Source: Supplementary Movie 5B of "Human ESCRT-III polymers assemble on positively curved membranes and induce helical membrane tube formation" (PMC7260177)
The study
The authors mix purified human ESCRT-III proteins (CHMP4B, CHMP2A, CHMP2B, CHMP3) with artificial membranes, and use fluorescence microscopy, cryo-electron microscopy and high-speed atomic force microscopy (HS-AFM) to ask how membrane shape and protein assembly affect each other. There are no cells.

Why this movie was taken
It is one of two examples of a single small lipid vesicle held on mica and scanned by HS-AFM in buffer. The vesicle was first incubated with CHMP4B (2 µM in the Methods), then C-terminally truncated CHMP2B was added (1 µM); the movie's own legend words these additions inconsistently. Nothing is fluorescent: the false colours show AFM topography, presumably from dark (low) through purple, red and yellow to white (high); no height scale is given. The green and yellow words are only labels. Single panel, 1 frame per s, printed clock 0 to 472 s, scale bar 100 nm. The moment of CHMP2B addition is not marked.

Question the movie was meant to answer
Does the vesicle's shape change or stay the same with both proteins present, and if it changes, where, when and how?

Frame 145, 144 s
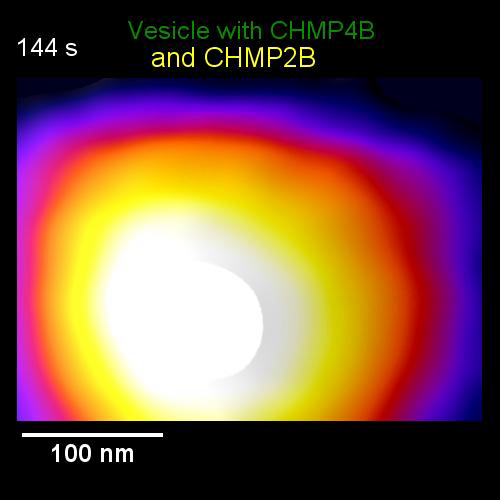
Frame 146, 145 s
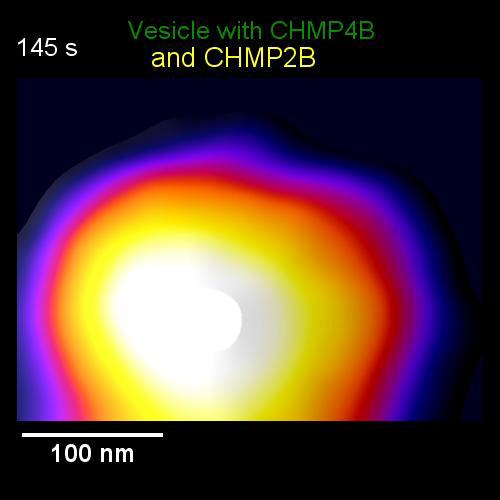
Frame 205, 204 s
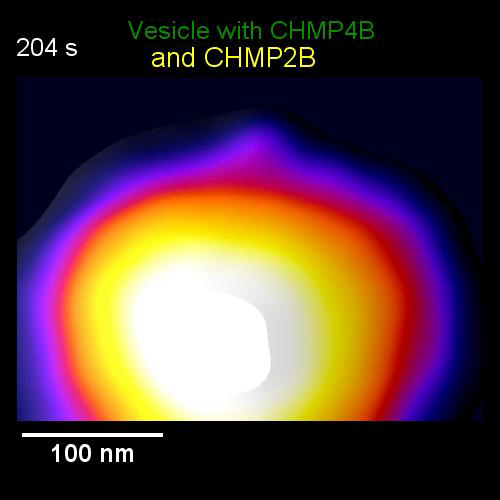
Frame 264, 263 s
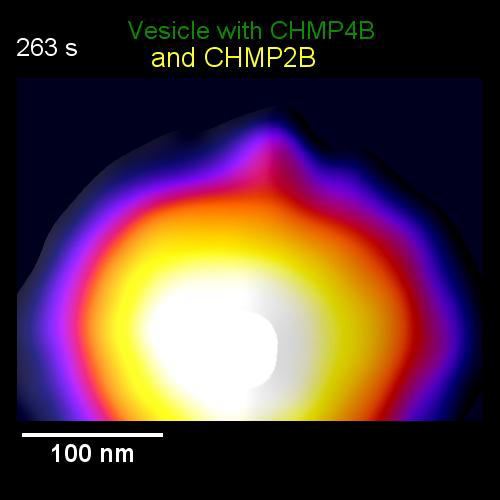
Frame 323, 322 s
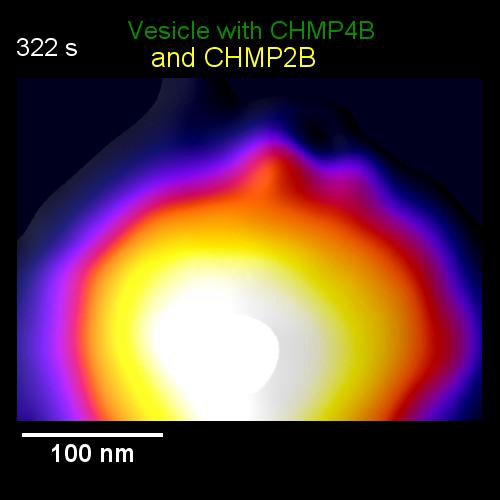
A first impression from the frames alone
The nub rises abruptly at about 230 s and the gain holds. Seen: the nub is low at 204, 215 and 229 s, then taller at 242, 256, 263 and 269 s; the notes put the rise between 229 and 230 s. The summit reads low at 229 s and saturated at 242 s, so that pair alone could contain a height offset. The fairer pair is 204 and 256 s: both have saturated summits and similar flanks, yet the nub is clearly higher at 256 s. The gain is therefore local. Inference: a bent membrane patch or CHMP4B/CHMP2B assembly may have snapped into a new state, or the nub may have stiffened and now resists the tip. Sudden capture of a particle is also possible.

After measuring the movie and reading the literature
Vesicle bump jumps up once, then stays
In one movie of one lipid vesicle bathed in two ESCRT-III proteins, a small bump on its edge jumped higher within about one to a few seconds at 230 s and stayed high to the end, whereas three earlier rises at the same spot had faded; the other comparable movie showed only gradual change.

The step is real, but it is one event on one vesicle. The tests that would name its cause (force series, trace/retrace, labelled or protein-free vesicles) cannot be run here, and the only comparable movie, 5A, does not show it: there the protrusion sharpens gradually over roughly 410-600 s and a ramp fits better than a step.

I converted the false colours to a height index and aligned frames on the vesicle's flanks, leaving the nub out. The gain after 230 s is confined almost wholly to the nub, so the first reader's worry about a height offset is answered. Nub height above its shoulders goes from 17 to 38 units between 229 and 230 s; a method without alignment finds the same jump. None of 300 simulated traces of autocorrelated noise matched it. A rise of about a second fits best, but a few seconds are possible, and one of three measures slightly prefers a ramp over 220-234 s. If the paper's 40-60 nm scale applies, the step is about 3-4 nm. The gain holds to 472 s apart from a partial dip at 249-259 s and two frames.

The event is not the nub's only jump. It rose at about 34, 64 and 121 s and fell at about 79 and 96 s; all three rises receded, and some changes were as large as the one at 230 s. Those earlier events coincide with sideways shifts of the vesicle image and are less secure. A slow rise from about 150 s underlies the step. A second nub grows gradually afterwards.

The paper reports an outward protrusion with both proteins and not with CHMP4B alone, so a protein-driven bulge is the natural reading. But the microscope records apparent height under a tapping tip, and CHMP2B stiffens vesicles, so a soft bulge turning stiff would look similar; capture of a particle is also possible. The first reader's 'snap into a new state' is allowed, not shown.

In what I read, the source gives no time course for this movie. The nearest result I opened is sudden, reversible buckling of yeast Snf7 spirals on soft supports. What remains new is a single-vesicle timing detail: rises that recede, then one that lasts. Raw heights, a force series and several vesicles would decide its meaning.

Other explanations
1. Stiffening under the tip (about 0.3). For: CHMP2B strongly rigidifies vesicles, including by HS-AFM on SUVs (PMC8033747). Against: lateral reach grew too. Not separable without a force series.
2. Capture of a protein or lipid particle (about 0.15). For: sudden; 3-4 nm is about one protein layer (general knowledge). Against: it sits on a slowly growing nub at a site of 3 earlier rises.
3. Global offset, force, tip or registration (about 0.05). Against: dx 0.0, flank change 0.0 to 2.4 at 230 s; offset p=0.61; far rim slopes p=0.3 and 0.06; registration-free jump. For: slight change in rim slope beside the nub and in fit error.
4. Ordinary fluctuation of a growing nub that happened not to recede (about 0.05). For: similar jumps earlier. Against: 0 of 300 autocorrelated-noise traces; no sustained return in about 240 s.
Hidden cut: clock continuous in the frames viewed and no duplicates, but not excluded.

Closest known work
PMC9023468 (opened, passages): nearest. HS-AFM of yeast Snf7 spirals on soft supports; sudden, reversible out-of-plane buckling of the innermost ring. Same: fast, reversible ESCRT-III shape transitions by HS-AFM. Differs: Snf7 alone, spirals resolved, indentation into a support. Left as new: the timing of one outward nub on one CHMP4B/CHMP2B vesicle, with receding rises and then a lasting step.
PMC8033747 (opened, passages): CHMP2B rigidifies vesicles; supports the stiffening rival; no growing nub in the passages read.
PMC7260177 (source, opened): same protrusion, no kinetics.
Abstracts only: PMC9612822 and PMC6806514 (models of ESCRT-III geometry change), PMC13475500 (theory with continuous and discontinuous filament-vesicle transitions), PMC5665648 (stochastic ESCRT-III exchange in yeast).

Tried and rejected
Global offset: rejected by flank registration and a registration-free measure. Smooth line only: worse than a step in windows around 230 s, and 0 of 300 noise traces match. 'Unique jump': rejected, earlier rises and falls are about as large. Repeat in 5A: not found; ramp preferred, though that measure is crude because 5A is a tilted 3D rendering. A brief pointed shape in 5A at about 140-150 s, before its CHMP2B caption, was seen but not pursued; if real it would weaken the need for CHMP2B. A dim-material index was background-dominated and not used.

